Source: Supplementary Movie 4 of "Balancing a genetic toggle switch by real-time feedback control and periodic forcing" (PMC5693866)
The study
E. coli carry a plasmid with two mutually repressing genes, lacI (co-expressed with red mKate2, RFP) and tetR (co-expressed with green mEGFP, GFP). aTc relieves repression by TetR; IPTG relieves repression by LacI. The authors vary both chemicals over time and follow the state of single cells.

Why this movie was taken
It tests periodic forcing without feedback. All cells get the same cycle, 180 min of 0.5 mM IPTG then 30 min of 50 ng/ml aTc, until about 17.5 h, then constant reference levels (0.25 mM IPTG, 20 ng/ml aTc). Cells were kept in IPTG beforehand. Left: merged GFP/RFP fluorescence of cells in parallel microfluidic growth chambers (37 °C), with a clock and bars giving the current IPTG, aTc and LB medium percentages; scale bar 10 µm. Top right: RFP (x) against GFP (y) levels, arbitrary units, one dot per measured cell. Bottom right: aTc and IPTG against time in hours. The clock runs from 0 to 22.5 h, about 5 min per frame.

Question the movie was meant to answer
How do red and green levels in individual cells behave during periodic inducer changes and after they stop?

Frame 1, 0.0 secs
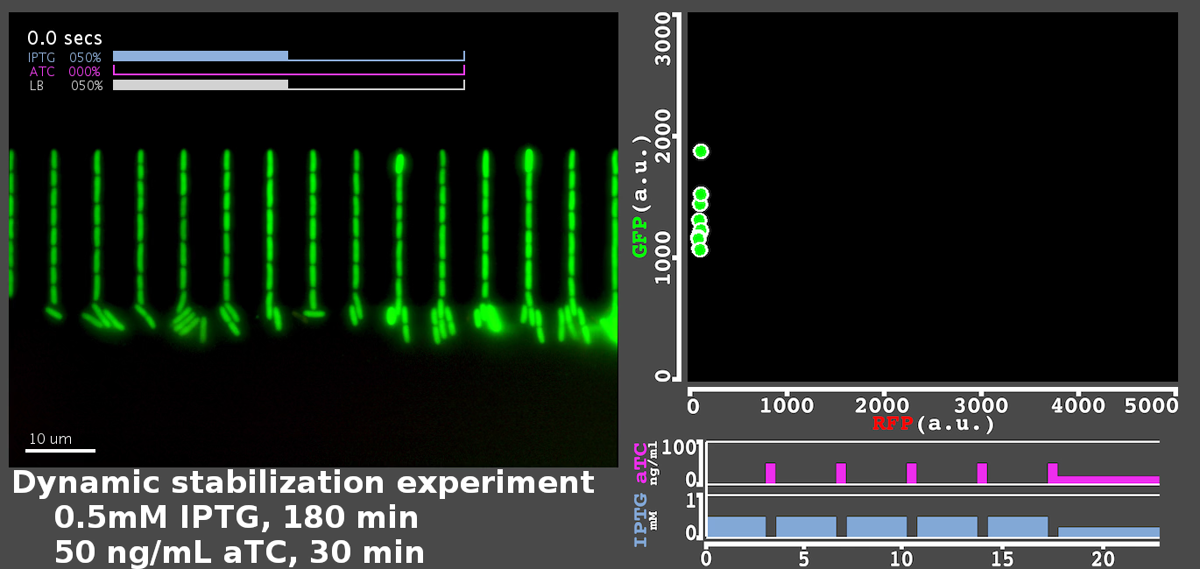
Each E. coli cell here carries a two-gene memory: LacI represses tetR-mEGFP, and TetR represses lacI-mKate2, so whichever repressor dominates silences the other and sustains its own state. IPTG disables LacI and favours the TetR/GFP state, while aTc disables TetR and lets LacI and RFP build up. The two fluorescent proteins are probably stable, in which case they fall mainly by dilution as cells grow and divide, and colour lags behind a change in promoter activity. The experiment asks whether long IPTG phases broken by brief aTc pulses, given to every cell alike, can hold a population away from either locked state despite cell-to-cell noise, and what the cells do once both inducers are held constant.

At the start, with IPTG present and aTc absent, the population is firmly in the TetR-dominant state: measured cells have GFP of about 1,050 to 1,900 and RFP near 100, as expected after IPTG pre-exposure. The roughly twofold GFP spread shows that a shared state still allows variable expression. The cells are stacked in single file, with some spilling from the open ends, as expected if growth pushes progeny out. A few cells at the closed ends are wider and brighter, perhaps because they divide abnormally or grow slowly.

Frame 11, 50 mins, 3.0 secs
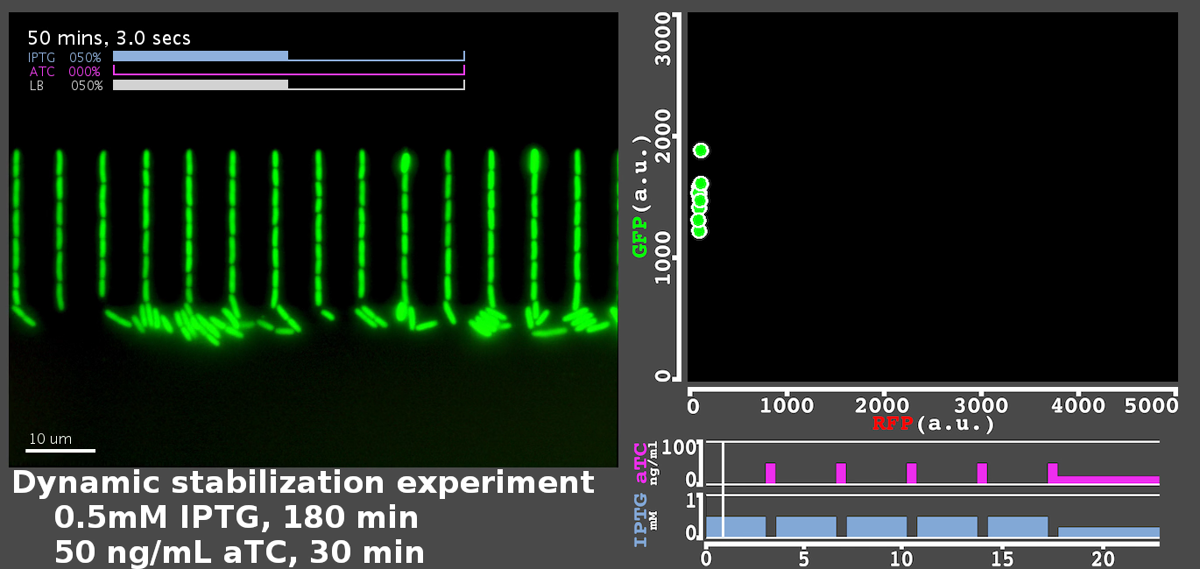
The cells remain locked in the TetR-dominant state: IPTG keeps LacI inactive, and TetR holds lacI-mKate2 shut, so RFP stays near 100 in every measured cell. Growth continues, since the files stay full while the cells at the open ends are repeatedly replaced, presumably pushed out by division and carried off by flow. GFP would be diluted by this growth, so its persistence implies that the tetR-mEGFP promoter is still active.

Most measured cells drift up slightly in GFP, with the dimmest rising from about 1,050 to 1,200, while the brightest ends where it began, near 1,900. Synthesis probably slightly exceeds dilution as cells approach their IPTG steady state; slower growth or a change in focus could also contribute. The wide, bright cells at the closed ends persist, as cells trapped there would, and stay in the same TetR state as their neighbours. The first aTc pulse is still about two hours away.

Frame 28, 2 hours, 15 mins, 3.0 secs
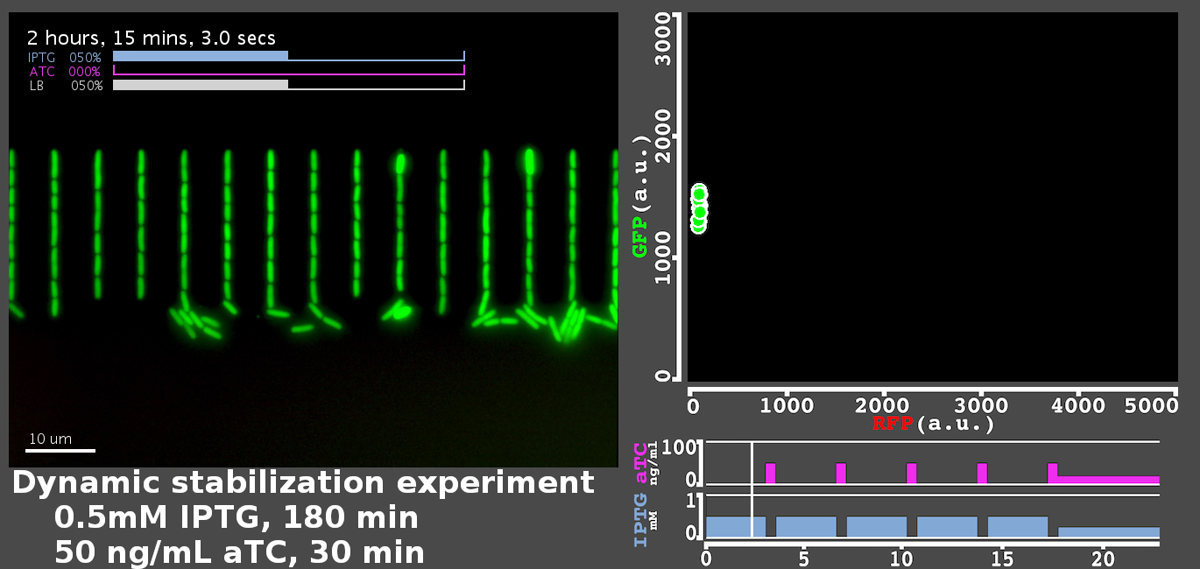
The cells stay in the TetR-dominant state and converge on a common expression level. The brightest measured cell falls steadily from about 1,900 to 1,550, while the dimmest hold near 1,250 and RFP stays near 100. This suggests that IPTG leaves one attractor, with expression fluctuating around a single mean: cells above it dilute GFP faster than they replace it. With so few cells measured, some of the narrowing could be chance. The small rise noted earlier did not continue as a population-wide trend, so it fits relaxation toward this mean better than a general excess of synthesis.

Growth keeps every file full even after most of the crowd outside the open ends disappears between about 1 h 30 and 1 h 45, probably swept off by flow; new cells then emerge there. The swollen cells at two closed ends persist. The first aTc pulse, about 45 minutes away, will therefore meet a fairly uniform population.

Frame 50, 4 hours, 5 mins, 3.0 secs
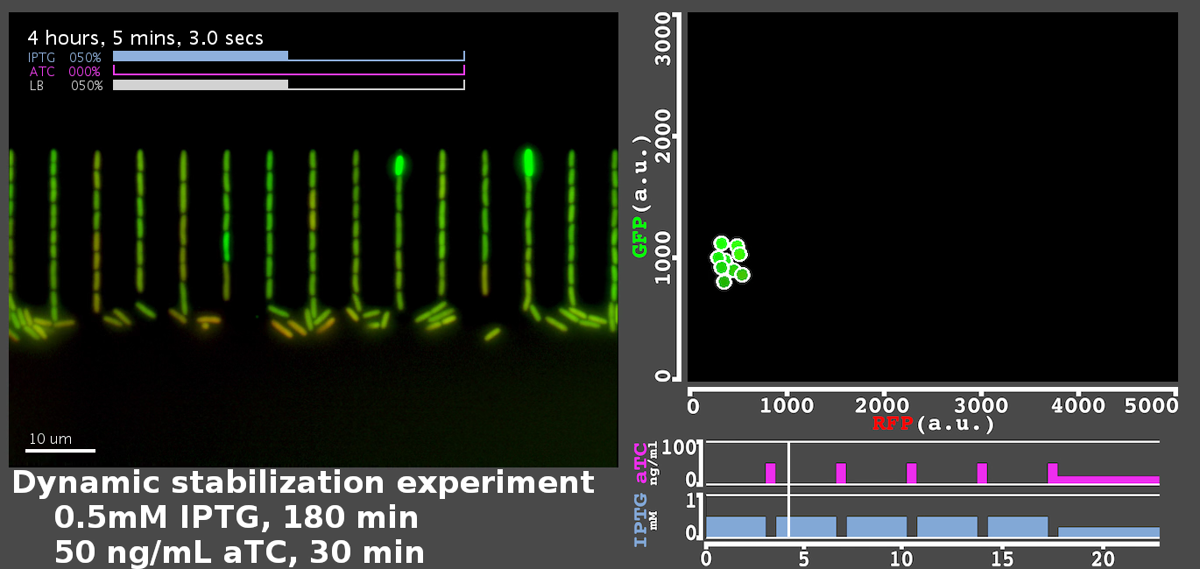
The first aTc pulse has disabled TetR long enough to release lacI-mKate2, pushing the cells out of the pure TetR state without flipping them. RFP stays near 100 through the 30-minute pulse and appears only after IPTG returns, reaching about 300 to 550 by 4 h 05. This lag probably reflects mKate2 maturation, plus lingering mRNA and aTc inside the cells, so the rise need not mean that the promoter is still fully open.

GFP falls to about 800 to 1,120, as dilution outpaces synthesis while LacI acts. The decline had already begun before aTc arrived, so my earlier idea of convergence on a fixed mean is weakened.

The same pulse produces unequal responses: RFP-rich cells sit beside GFP-dominant ones, and some cells spilled at the open ends are among the most RFP-rich, perhaps through better medium access. The swollen cells stay strongly GFP-dominant, consistent with slow growth and little dilution. Returning IPTG should now inactivate the new LacI.

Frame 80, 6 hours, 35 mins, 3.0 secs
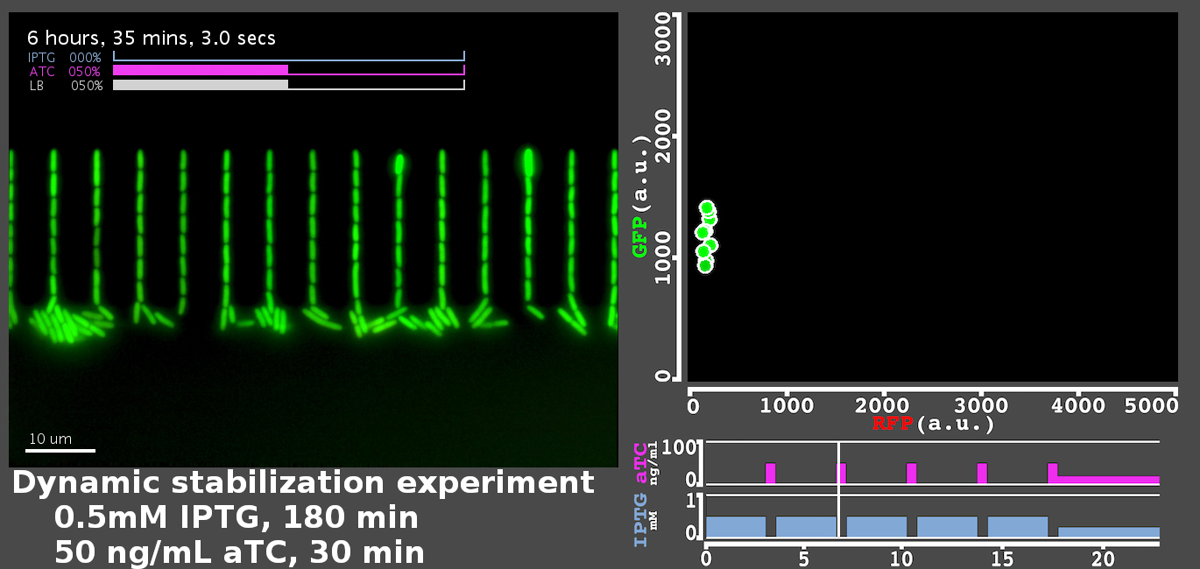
The population returns to the TetR-dominant state: the aTc pulse pushed these cells partway toward LacI dominance, and IPTG pulled them back before LacI could lock in. RFP keeps climbing to about 400 to 850 by 4 h 30, roughly an hour after aTc ended, so reporter output far outlasts the stimulus. It then falls in all measured cells, to about 130 to 220 at 6 h 35. Its excess over baseline roughly halves every 30 to 40 minutes late in the decline, as expected if TetR has closed the lacI-mKate2 promoter and growth dilutes the remaining protein.

GFP recovery is staggered. The dimmest cell reaches about 600 near 5 h while the brightest is already rising, probably because cells differ in how much TetR survived the pulse. All now lie at 930 to 1,420, still below most pre-pulse values, so GFP has not fully reset. aTc has just replaced IPTG again, but its effect is not yet visible.

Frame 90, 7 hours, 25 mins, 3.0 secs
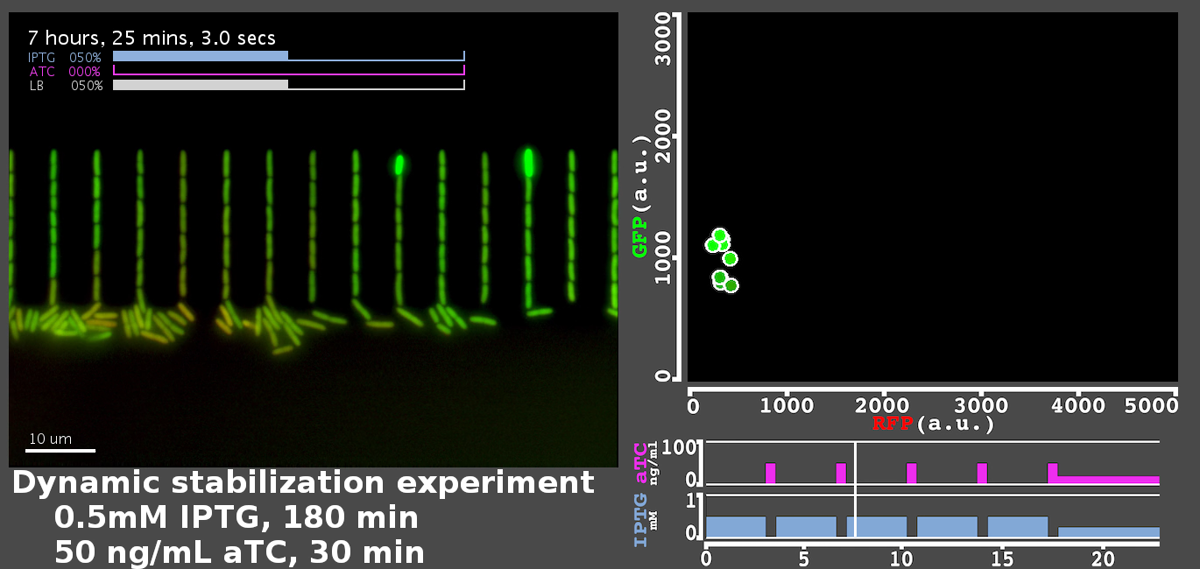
The second aTc pulse again releases lacI-mKate2 without flipping the cells: every measured cell stays GFP-dominant as RFP begins to rise. RFP remains near 100 to 200 while aTc is present, climbs only after IPTG returns at about 7 h, and reaches about 230 to 430 by 7 h 25. This repeats the lag after the first pulse, as expected if promoter opening precedes mKate2 maturation.

GFP slips from 930–1,420 to about 770–1,190 over 50 minutes. Dilution alone, at the rate suggested by the earlier RFP decay, would remove more than half, so tetR-mEGFP is probably still being expressed under incomplete LacI repression.

Cells within a file tend to respond alike, while neighbouring files differ, perhaps because relatives share inherited repressor levels. Spilled cells at some open ends are again RFP-rich. GFP predicts the response only loosely: the dimmest cell has the most RFP, but similarly dim cells have less. The swollen cells remain strongly GFP-dominant.

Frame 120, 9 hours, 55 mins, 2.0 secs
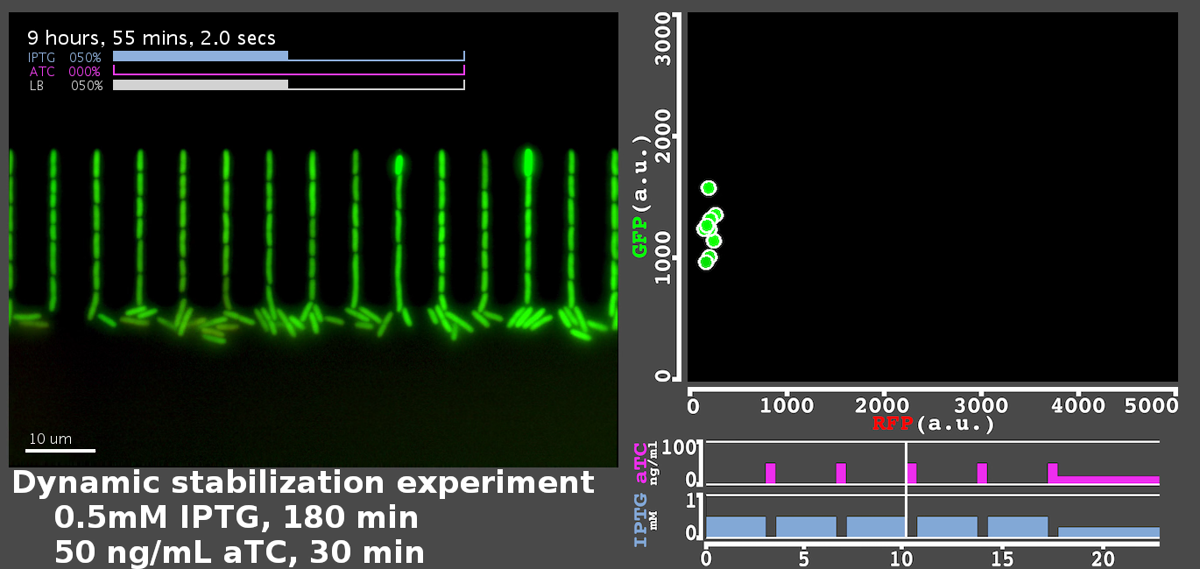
The cells complete a second forced excursion and return to the TetR-dominant state, so the inducer cycle is producing a repeatable oscillation. RFP peaks at about 400 to 950 around 8 h 15, over an hour after aTc ended, then falls to 150–270. From 8 h 40 its excess over baseline halves roughly every 35 to 40 minutes, again fitting closed lacI-mKate2 promoters plus growth dilution. GFP dips to about 600 in the dimmest cells and recovers to 960–1,580, close to the range before this pulse.

Near the peak, RFP and GFP become inversely related, and the most LacI-tilted cells recover last. This fits mutual repression better than the loose relationship noted earlier. With IPTG holding LacI off, these cells still return, so none has locked in.

One cell midway along a file brightens in both reporters, elongates, and is pushed out by about 9 h 30. It probably failed to divide, and its transit shows the files turning over. The third aTc pulse is imminent.

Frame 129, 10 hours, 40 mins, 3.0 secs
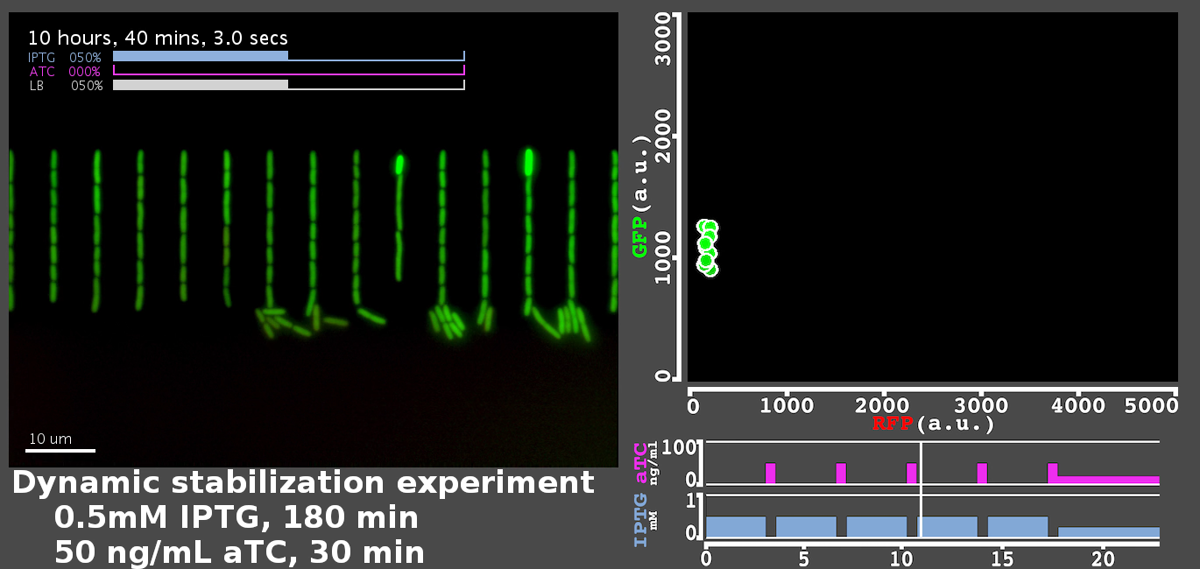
The third aTc pulse reaches the circuit, but its effect is still mostly hidden. Removing IPTG lets LacI repress tetR-mEGFP again, while aTc frees lacI-mKate2. GFP barely moves for the first 20 minutes, then falls faster, taking the brightest measured cell from about 1,580 to 1,270 by 10 h 40; the dimmest slips only from about 960 to 900. The delay probably covers IPTG loss and maturation of mEGFP already made. RFP drifts down from 150–270 to about 150–220, so leftover mKate2 is probably still diluting while new protein has yet to fluoresce. GFP loss thus leads RFP gain.

Some spilled cells at the open ends already show RFP at 10 h 40, again ahead of the chambers. Below one swollen, strongly GFP-dominant cell, the neighbouring cells have become filaments that grow but rarely divide; one pushes out and is gone by 10 h 30, leaving a short file of two filaments joined end to end. The swollen cell itself has not lengthened since the start, so it is probably growth-arrested, and the file is renewed by the cells below it.

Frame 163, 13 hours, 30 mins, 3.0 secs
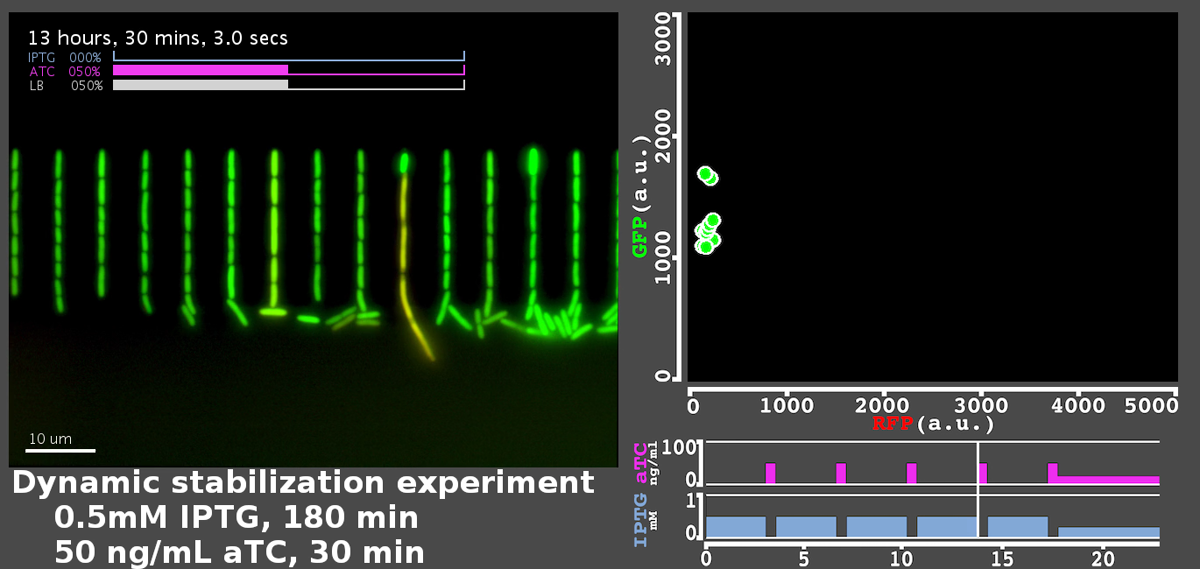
The cells complete a third excursion and return to the TetR-dominant state, so periodic forcing has now reset the circuit three times without a measured cell locking into the LacI state. RFP peaks near 270–780 a little over an hour after aTc ended, then falls to 130–240. GFP dips to about 600 in the dimmest cells and recovers to 1,080–1,700, so repeated pulses leave no cumulative tilt toward LacI. Recovery splits the cells: two reach nearly 1,700 while the rest remain below about 1,310, probably reflecting how much TetR each regained early.

The two filaments below one swollen cell show what growth contributes. They accumulate both reporters, and the inner one lengthens only about 1.7-fold in nearly three hours, while cells in ordinary files double about every 35 minutes. They keep their RFP after their neighbours lose theirs, as expected if stable mKate2 clears mainly by dilution. Growth as well as division therefore fails in these cells. In another file growth slows to a doubling of about 90 minutes, and its cells become longer and brighter in both reporters, again fitting weaker dilution. The fourth aTc pulse has just begun.

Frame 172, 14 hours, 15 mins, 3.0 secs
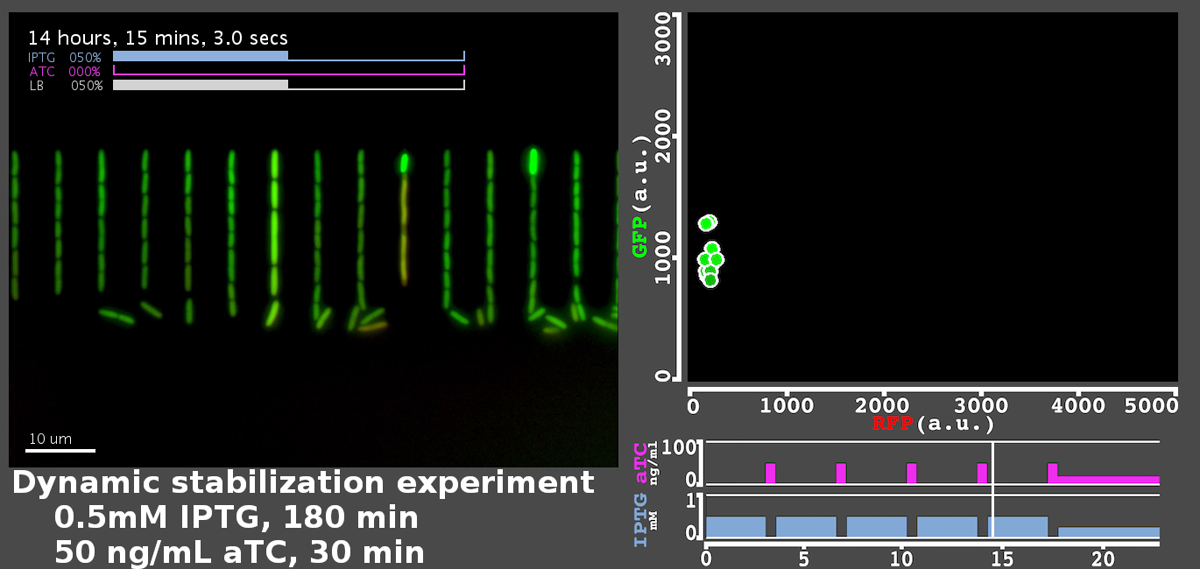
The fourth aTc pulse loosens the TetR-dominant state in the same order as before: tetR-mEGFP output falls first, and lacI-mKate2 lags. Measured GFP barely moves until about 13 h 45, then drops faster, from 1,080–1,700 to about 810–1,290 by 14 h 15. LacI, active again once IPTG left, is probably repressing tetR, but the late loss is slower than dilution alone would give, so some mEGFP is probably still being made or maturing. RFP rises only slightly by 14 h 15, to roughly 150–290, after IPTG has returned. Even the two brightest cells fall in step, so high TetR does not shield them.

The two filaments under a swollen cell come apart near the chamber mouth around 14 h, and the outer one is gone by about 14 h 05. A septum already lay between them well before this pulse, so this is two long-divided cells parting, probably pulled by flow, and not a new division. Some spilled cells were already RFP-rich as this pulse began, so leftover mKate2, rather than better medium access, may explain part of their apparent lead.

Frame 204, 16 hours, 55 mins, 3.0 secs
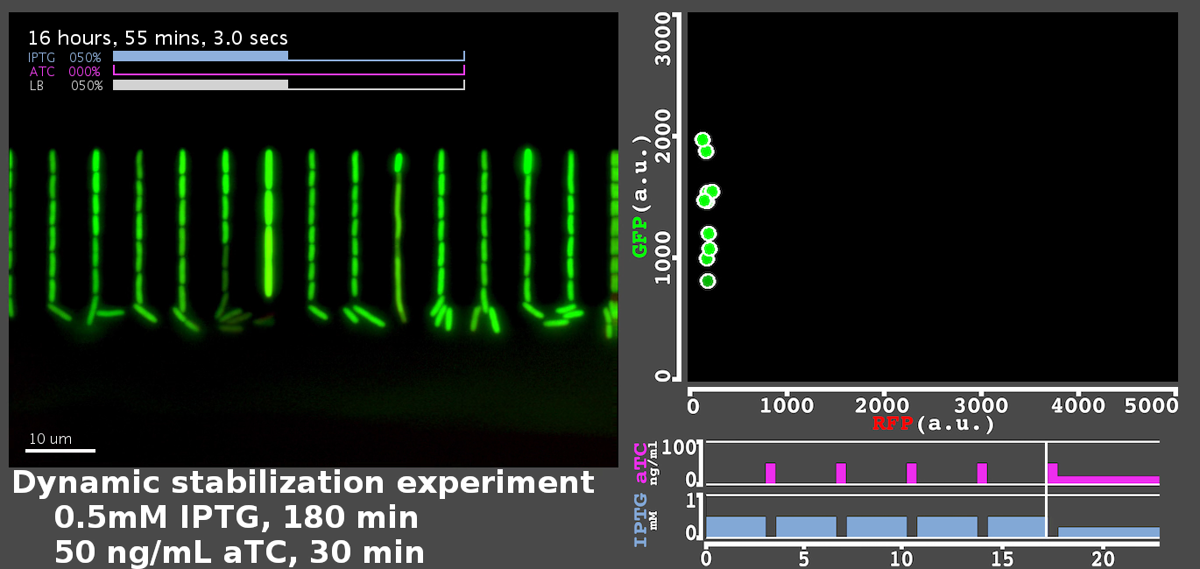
The cells complete a fourth excursion and return to the TetR-dominant state, but recover more unevenly than before. mKate2 peaks near 280–810 around 15 h 10, about an hour after aTc ended, then falls to 130–230 by 16 h 55. The highest cells' excess over baseline halves about every 35 to 40 minutes, matching both earlier cycles and the roughly 35-minute doubling of the cells themselves, so closed lacI-mKate2 promoters and growth dilution still explain it.

GFP spreads instead of resetting together: the brightest cells are rising again by 15 h 35 and reach about 1,960, while the dimmest barely climb from 700 to 800. IPTG thus reliably clears the LacI state without equalising tetR expression, perhaps because TetR left after the pulse, growth and plasmid copy number differ. One file even has dim cells below brighter ones, so kinship does not guarantee similarity.

The file that had begun to brighten nearly stops growing, its cells now needing about seven hours to double; they widen and stay very GFP-bright. The remaining filament under one swollen cell gains no visible RFP from this pulse. Its RFP falls by about 40% while it lengthens about 1.3-fold and its GFP holds, so growth dilutes only part of the loss; bleaching or protein turnover probably adds to it.

